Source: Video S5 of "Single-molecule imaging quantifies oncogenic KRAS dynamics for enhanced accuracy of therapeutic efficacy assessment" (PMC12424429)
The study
The authors track individual molecules of KRAS (wild-type and cancer mutants) and of signalling partners at the plasma membrane of living human SW48 colorectal cancer cells, before and after EGF, and with targeted drugs.

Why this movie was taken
It is a two-colour recording of KRAS with SOS1, the exchange factor that loads KRAS with GTP. Wild-type KRAS is tagged with tdStayGold (green); SOS1 carries a HaloTag labelled with TMR dye (magenta). Both are expressed sparsely so that single spots can be followed. Cells were serum-starved for 1 h, then given 10 nM EGF. The basal membrane facing the coverslip was imaged by TIRF at 37°C with two cameras, one per colour, at 33 ms per frame. The movie opens with a title card, then shows one small enlarged, merged field. Label: replay slowed 5x, 6 fps. Scale bar 1 µm. No clock is visible in the sample frames; the exact time after EGF is not stated.

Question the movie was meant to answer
How do single KRAS and SOS1 molecules move at the membrane after EGF, and is there any relation between their positions and movements?

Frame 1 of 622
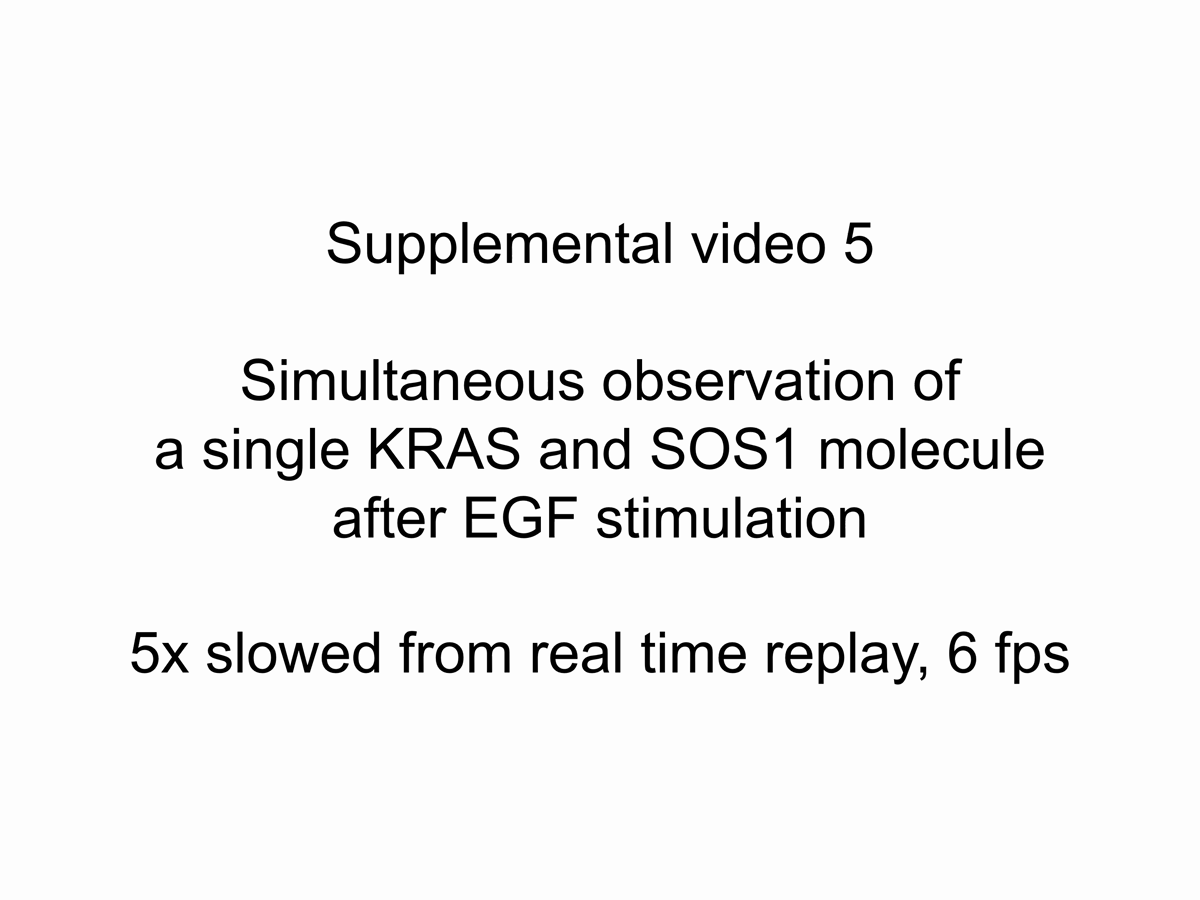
KRAS is a small GTPase held on the inner face of the plasma membrane by a farnesyl lipid and a positively charged tail, so it can diffuse sideways while switching between GDP-bound (off) and GTP-bound (on) states. In other work, SOS1 waits mostly in the cytosol, autoinhibited. EGF makes its receptor autophosphorylate, GRB2 docks there and brings SOS1 along, and contacts with membrane lipids help release its inhibition. SOS1 then opens KRAS's nucleotide pocket so that abundant cellular GTP replaces GDP. RAS-GTP can also bind a second, allosteric site on SOS1, holding it at the membrane and boosting its activity.

The experiment asks whether single KRAS and SOS1 molecules meet, slow or travel together on the basal membrane. Cytosolic SOS1 should move too fast to form a sharp spot at 33 ms, so a distinct SOS1 spot probably marks a membrane-bound molecule. Brief overlap could be chance, since the optical limit far exceeds the size of a complex; shared movement over many frames would be stronger evidence. Unlabelled endogenous partners remain unseen.

No cell is visible yet: the title card says only that EGF has already been added, so receptor signalling is presumably under way, but KRAS and SOS1 behaviour remains unknown.

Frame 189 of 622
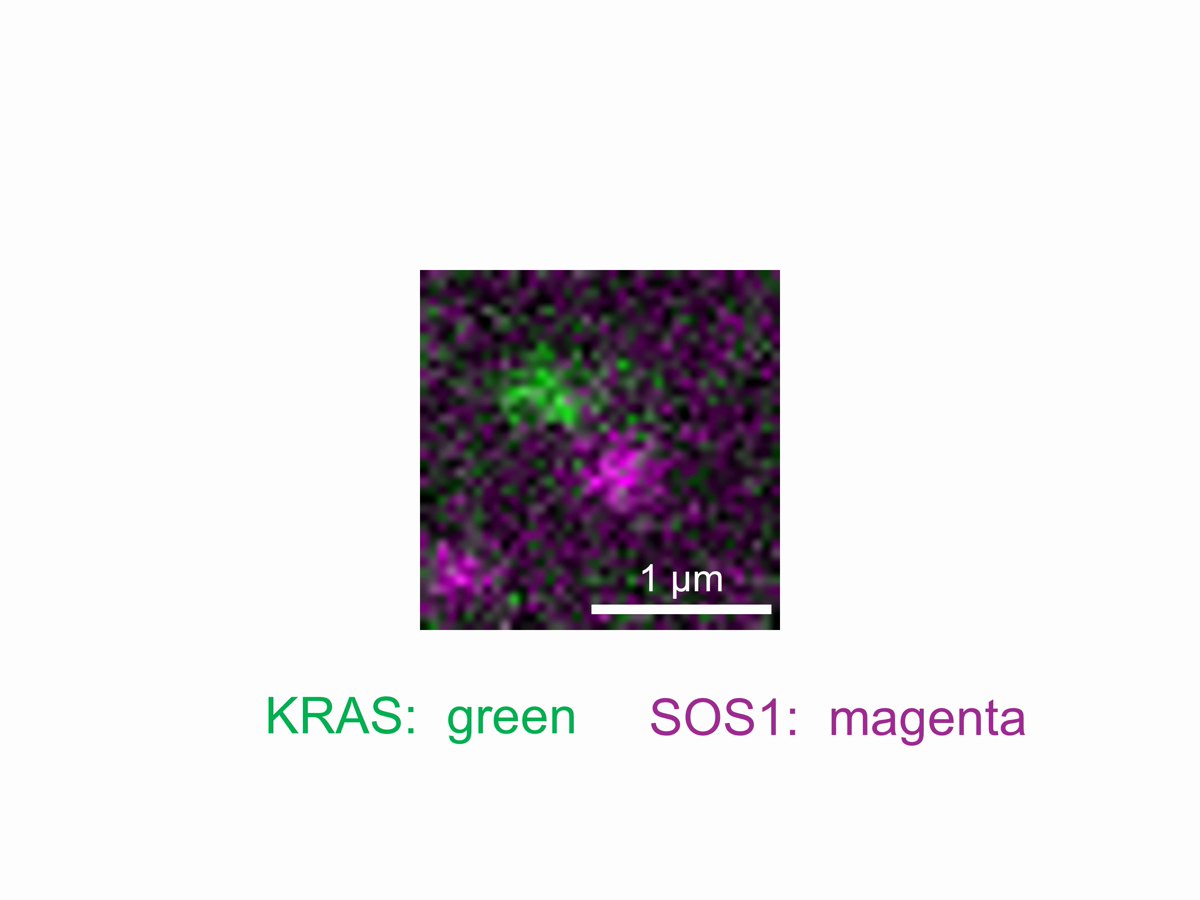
At this moment one labelled KRAS and two SOS1 molecules occupy the same small patch of basal membrane without being joined. The KRAS spot lies roughly 0.6 µm from the nearer SOS1, well beyond the optical limit and far more than a complex about 10 nm across could span, so this KRAS is not being loaded by either labelled SOS1 now.

Both SOS1 molecules form distinct spots, which suggests they are held at the membrane, probably by GRB2 on activated EGF receptors, by lipids, or by unlabelled RAS in the allosteric or catalytic site. The frame cannot tell these apart, nor show that EGF caused the recruitment, because there is no pre-EGF view.

KRAS's nucleotide state is also invisible here. In HeLa cells the fast majority of KRAS4B diffuses at about 0.95 µm²/s [PMC7060043]. At that rate KRAS could cover this gap in roughly 0.1 s, so the pair could meet within about three camera exposures. With only a title card before, no movement can be judged yet.

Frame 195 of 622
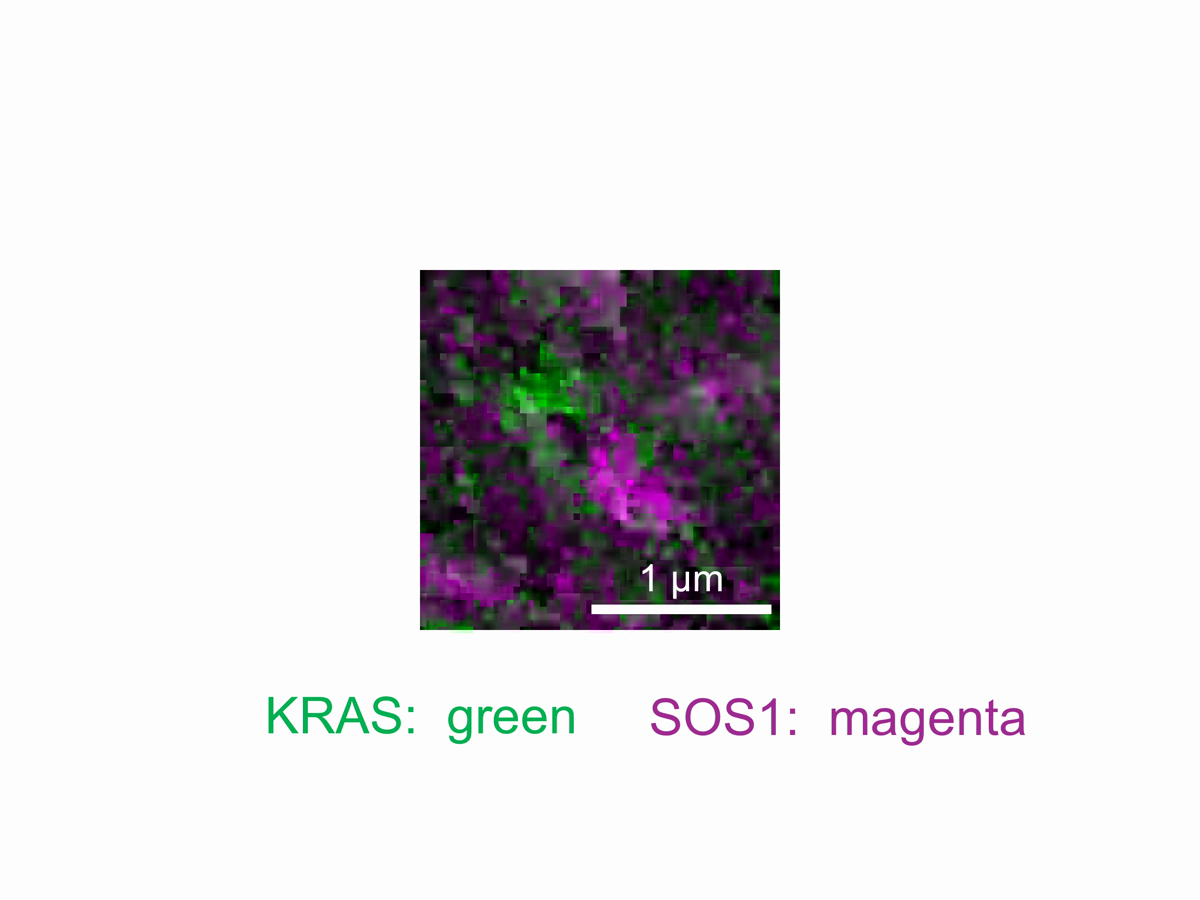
KRAS and the nearer SOS1 remain separate membrane-bound molecules. KRAS has hardly moved, and SOS1 shows at most a small displacement of about 0.1 µm, slightly away from KRAS. The gap is still roughly 0.6-0.7 µm, so they have not met. SOS1's drawn-out signal could partly reflect movement during the exposure, but video compression has blurred this frame, so its shape says nothing about clustering or a second SOS1. The more distant SOS1 also persists, though less distinctly.

This is the next recorded image, one 33 ms exposure later. A freely diffusing KRAS at about 1 µm²/s would typically move about 0.35 µm in that time. KRAS's step of less than 0.1 µm could mean brief slowing by a bound partner or a membrane compartment, but free diffusion gives an occasional short step too, and compression may be keeping the old position. SOS1's continued presence fits membrane attachment, probably through GRB2-receptor complexes, lipids or unlabelled RAS. One step cannot show coordinated movement.

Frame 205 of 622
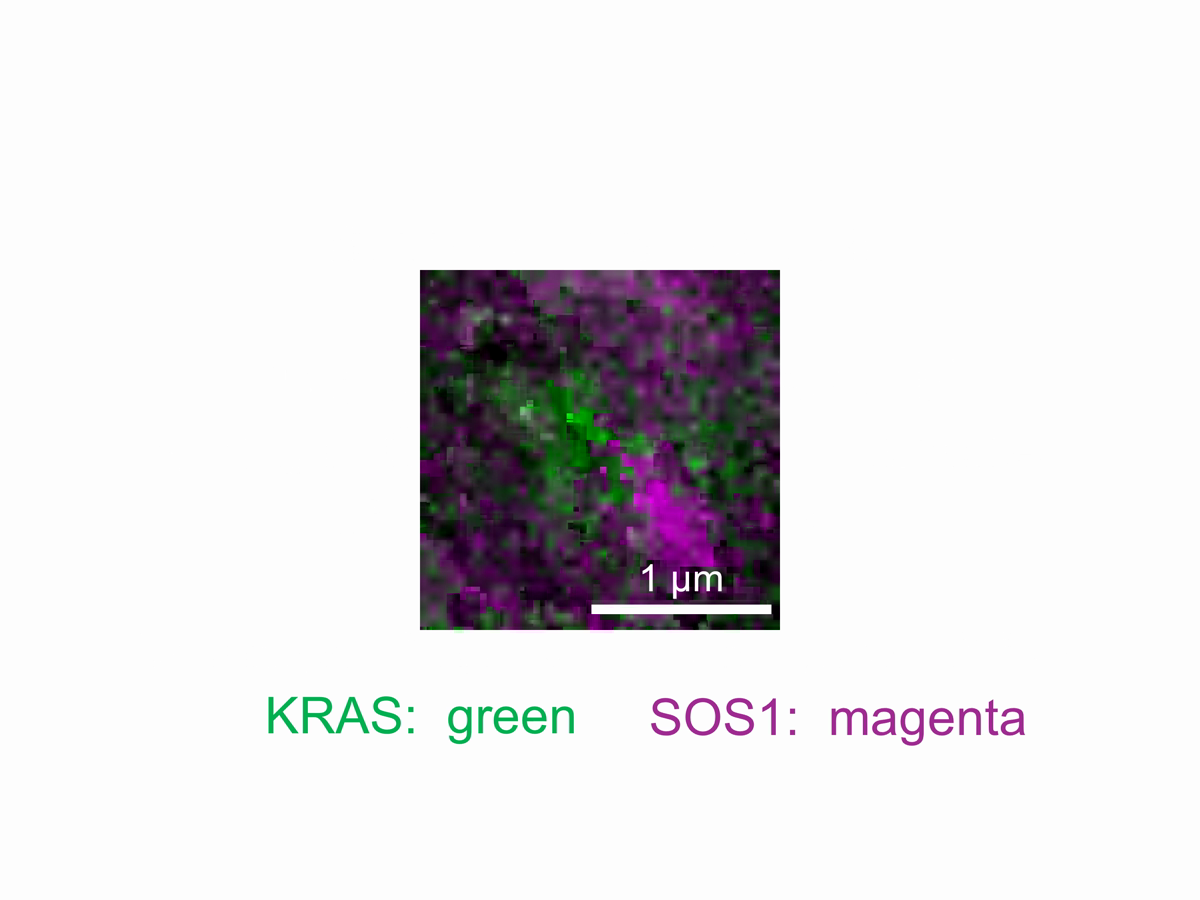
KRAS and the nearer SOS1 have both moved about 0.3 µm in roughly the same direction, so their gap is still about 0.6-0.7 µm. KRAS has stepped to where it faces SOS1's near edge, but their centres remain too far apart for direct binding. Only one further exposure (33 ms) has passed, in which free KRAS (about 1 µm²/s) would typically cover about 0.35 µm. KRAS's step therefore needs no tether or directed transport, and weakens the earlier suggestion that it was slowed.

SOS1's similar step suggests that it is held at the membrane by something mobile rather than fixed, perhaps a lipid or unlabelled RAS. Compression still distorts these images, so SOS1's step is uncertain, and the parallel steps could be chance. A camera offset could also make a joined pair look separated, so my earlier statement that this KRAS was not being loaded assumed good alignment.

The more distant SOS1 is no longer distinct: it may have detached, bleached or diffused away.

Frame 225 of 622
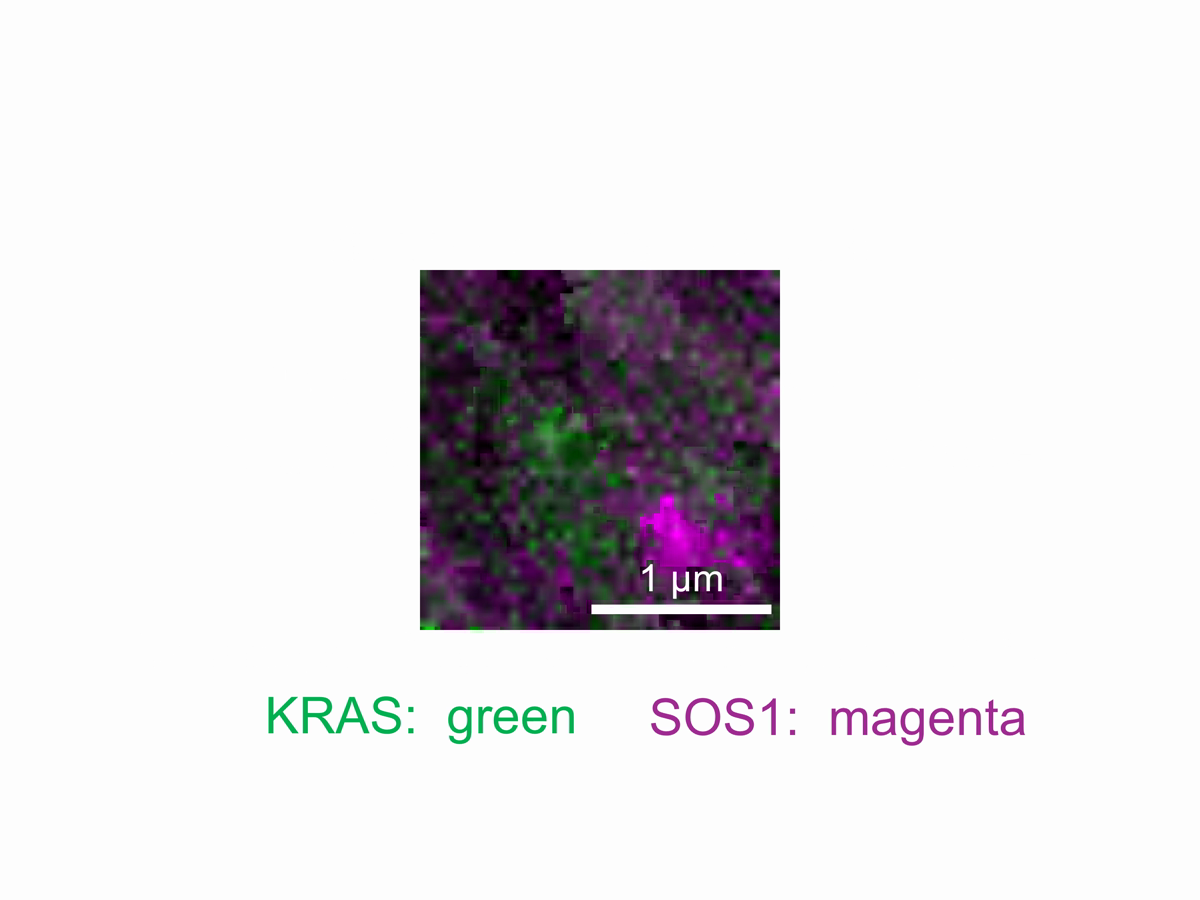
KRAS and SOS1 do not keep up their parallel movement: SOS1 stays almost in place while KRAS becomes harder to follow. Two exposures (about 67 ms) have passed, in which a freely diffusing KRAS (about 1 µm²/s) would typically cover about 0.5 µm. SOS1 has moved only about 0.1 µm and remains distinct, which fits a slower attachment, perhaps to a GRB2-receptor complex or to several partners at once. This weakens my guess that a lipid or unlabelled RAS alone carries it, although a chance run of short steps, or an old position kept by compression, is possible.

KRAS's signal spreads out and fades, then returns as a faint spot slightly farther from SOS1, about 0.8 µm away. KRAS probably moved during exposures, but this may be a different KRAS molecule, and the spot is barely above background. The widening gap makes the earlier shared step look more like chance, and no joining of KRAS and SOS1 is visible.

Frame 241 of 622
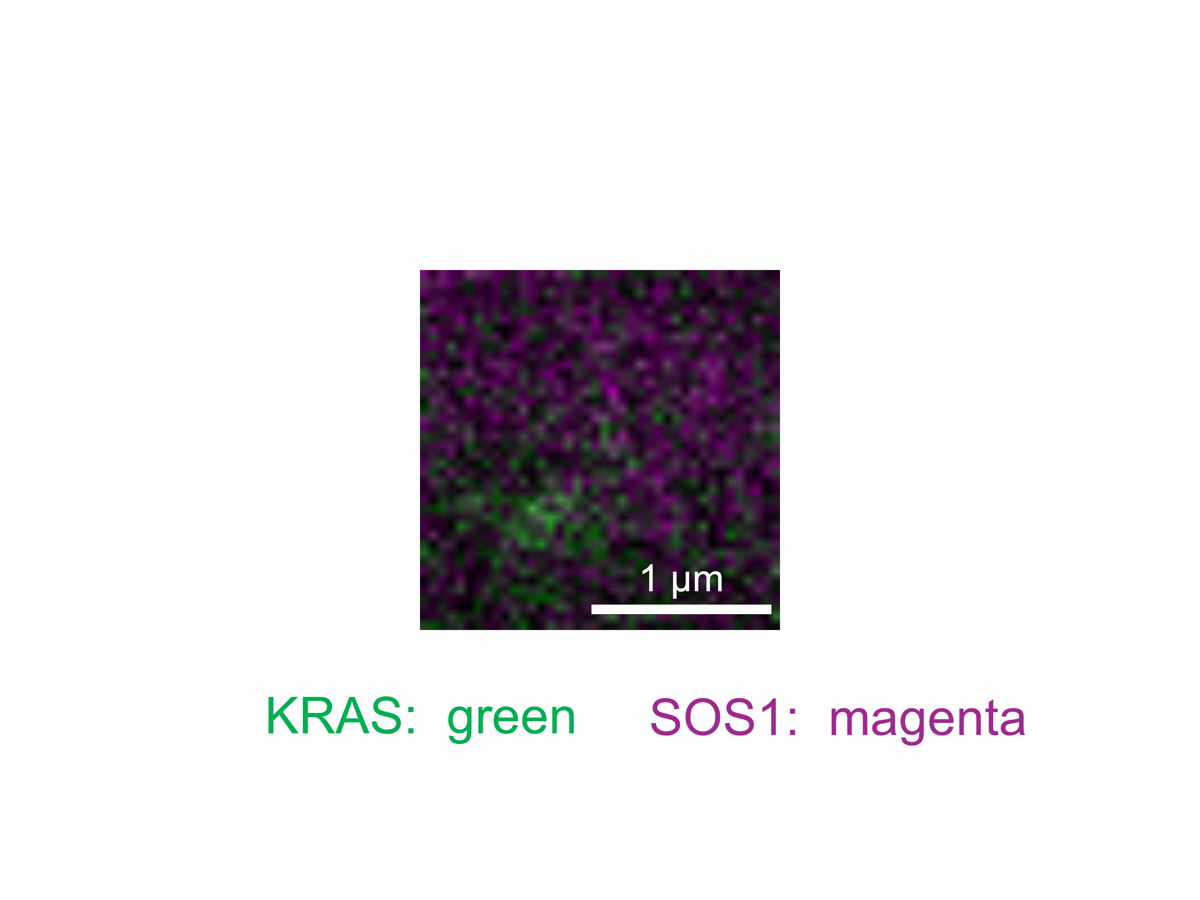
SOS1 has left view while KRAS continues to explore the membrane alone. No SOS1 signal remains above background, so the molecule may have returned to the cytosol, where it moves too fast to image. TMR bleaching, blinking or a quick exit from this small field would look the same. If detachment is right, its attachment was reversible, which would limit how long one SOS1 can load nearby KRAS. The spot was seen for at most five exposures, under 0.2 s, though it may have landed before the recording began.

KRAS reappears about 0.5 µm away, assuming it is the same molecule. Only one exposure (33 ms) separates this image from the last, so the step is longer than the typical 0.35 µm at about 1 µm²/s but still within the range of free diffusion. It needs no tether, and another KRAS is possible. It is still about 0.7 µm from SOS1's last position, so the loss did not follow a visible meeting.

The dimmer SOS1 and the two KRAS patches just before this frame were compression remnants of the same exposure. They therefore show neither a gradual SOS1 loss nor a second KRAS.

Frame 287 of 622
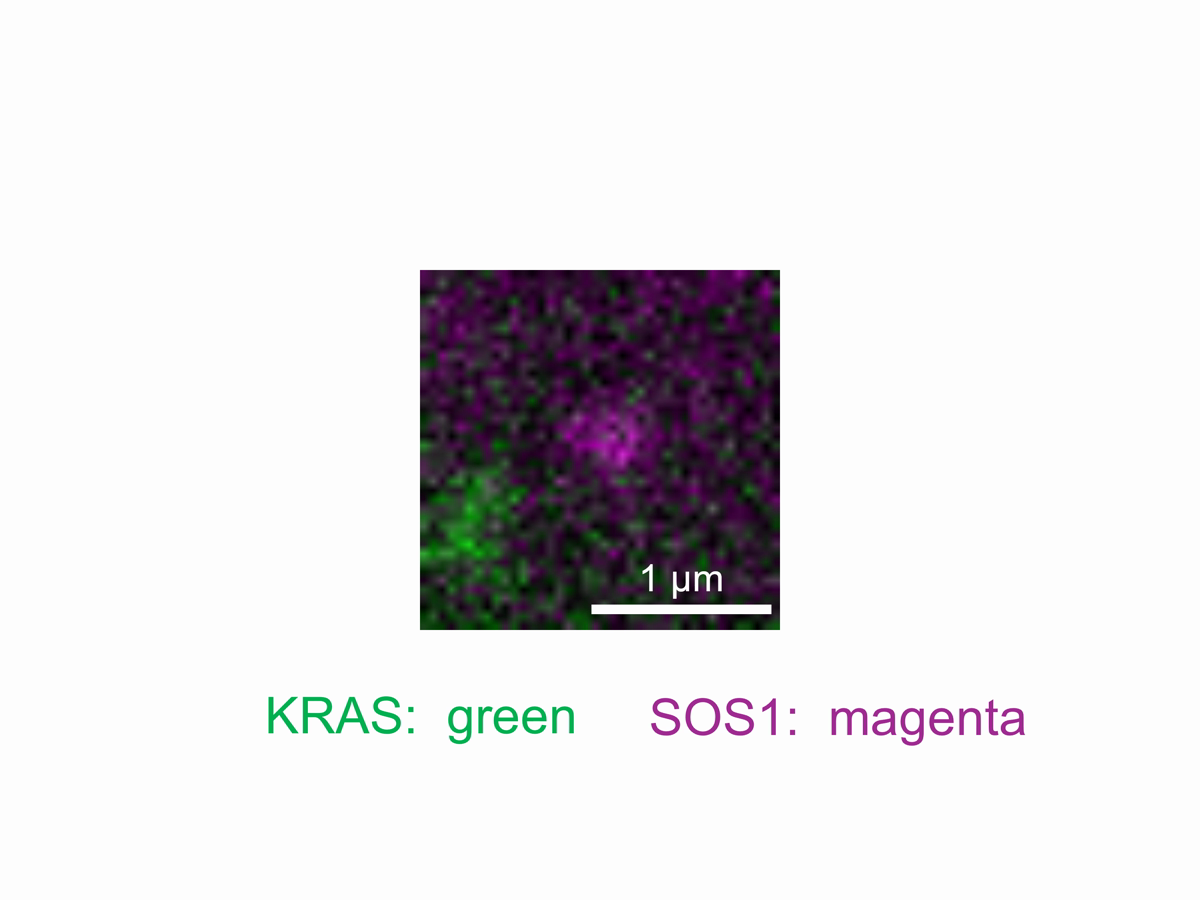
SOS1 has probably been newly recruited from the cytosol to this patch of membrane, while KRAS is still well away from it. After a gap with no SOS1 spot, a faint signal gathers in the middle of the field and sharpens over two to three exposures (roughly 70-100 ms), shifting only about 0.1 µm. Its appearance away from the edges favours landing over sideways entry, although recovery from TMR blinking could look similar. The small shift fits attachment to something slow, perhaps a GRB2-receptor complex, as suggested for the earlier SOS1.

KRAS faded, was not distinct for two exposures, and is now a brighter spot about 0.5 µm from where it was last seen. Free KRAS (about 1 µm²/s) would typically cover about 0.6 µm in the roughly 100 ms elapsed, but this may equally be a different KRAS entering from the nearby edge.

The two are about 1 µm apart, so no visible meeting with labelled KRAS preceded SOS1's arrival; unlabelled RAS could still have helped.

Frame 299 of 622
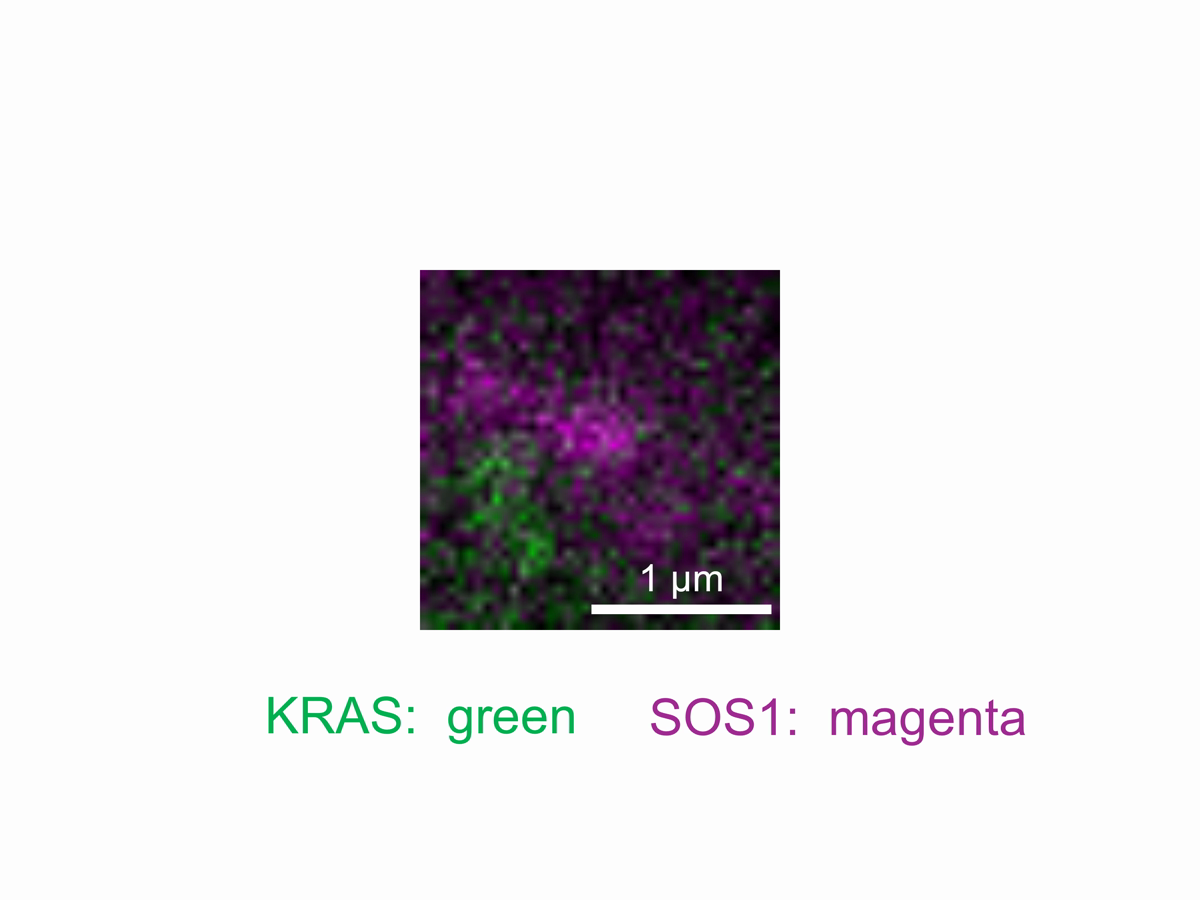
SOS1 stays bound to the membrane while KRAS wanders closer, but the two have not met. SOS1 has shifted less than 0.1 µm and is slightly brighter. One exposure (33 ms) has passed, and a free KRAS (about 1 µm²/s) would typically cover about 0.35 µm. This further short step supports the idea of a slow attachment, such as a GRB2-receptor complex, and argues against a passing cytosolic molecule.

KRAS's signal has stretched into a streak about 0.5 µm long, its middle roughly 0.3 µm from its last position and nearer SOS1. Movement during the 33 ms exposure could cause this, as could two KRAS molecules side by side. The gap has narrowed from about 1 to 0.6-0.65 µm, which free diffusion easily explains without attraction.

A fainter SOS1 patch has appeared about 0.7 µm from the first. It may be another SOS1 landing, but it is too close to background to be sure.

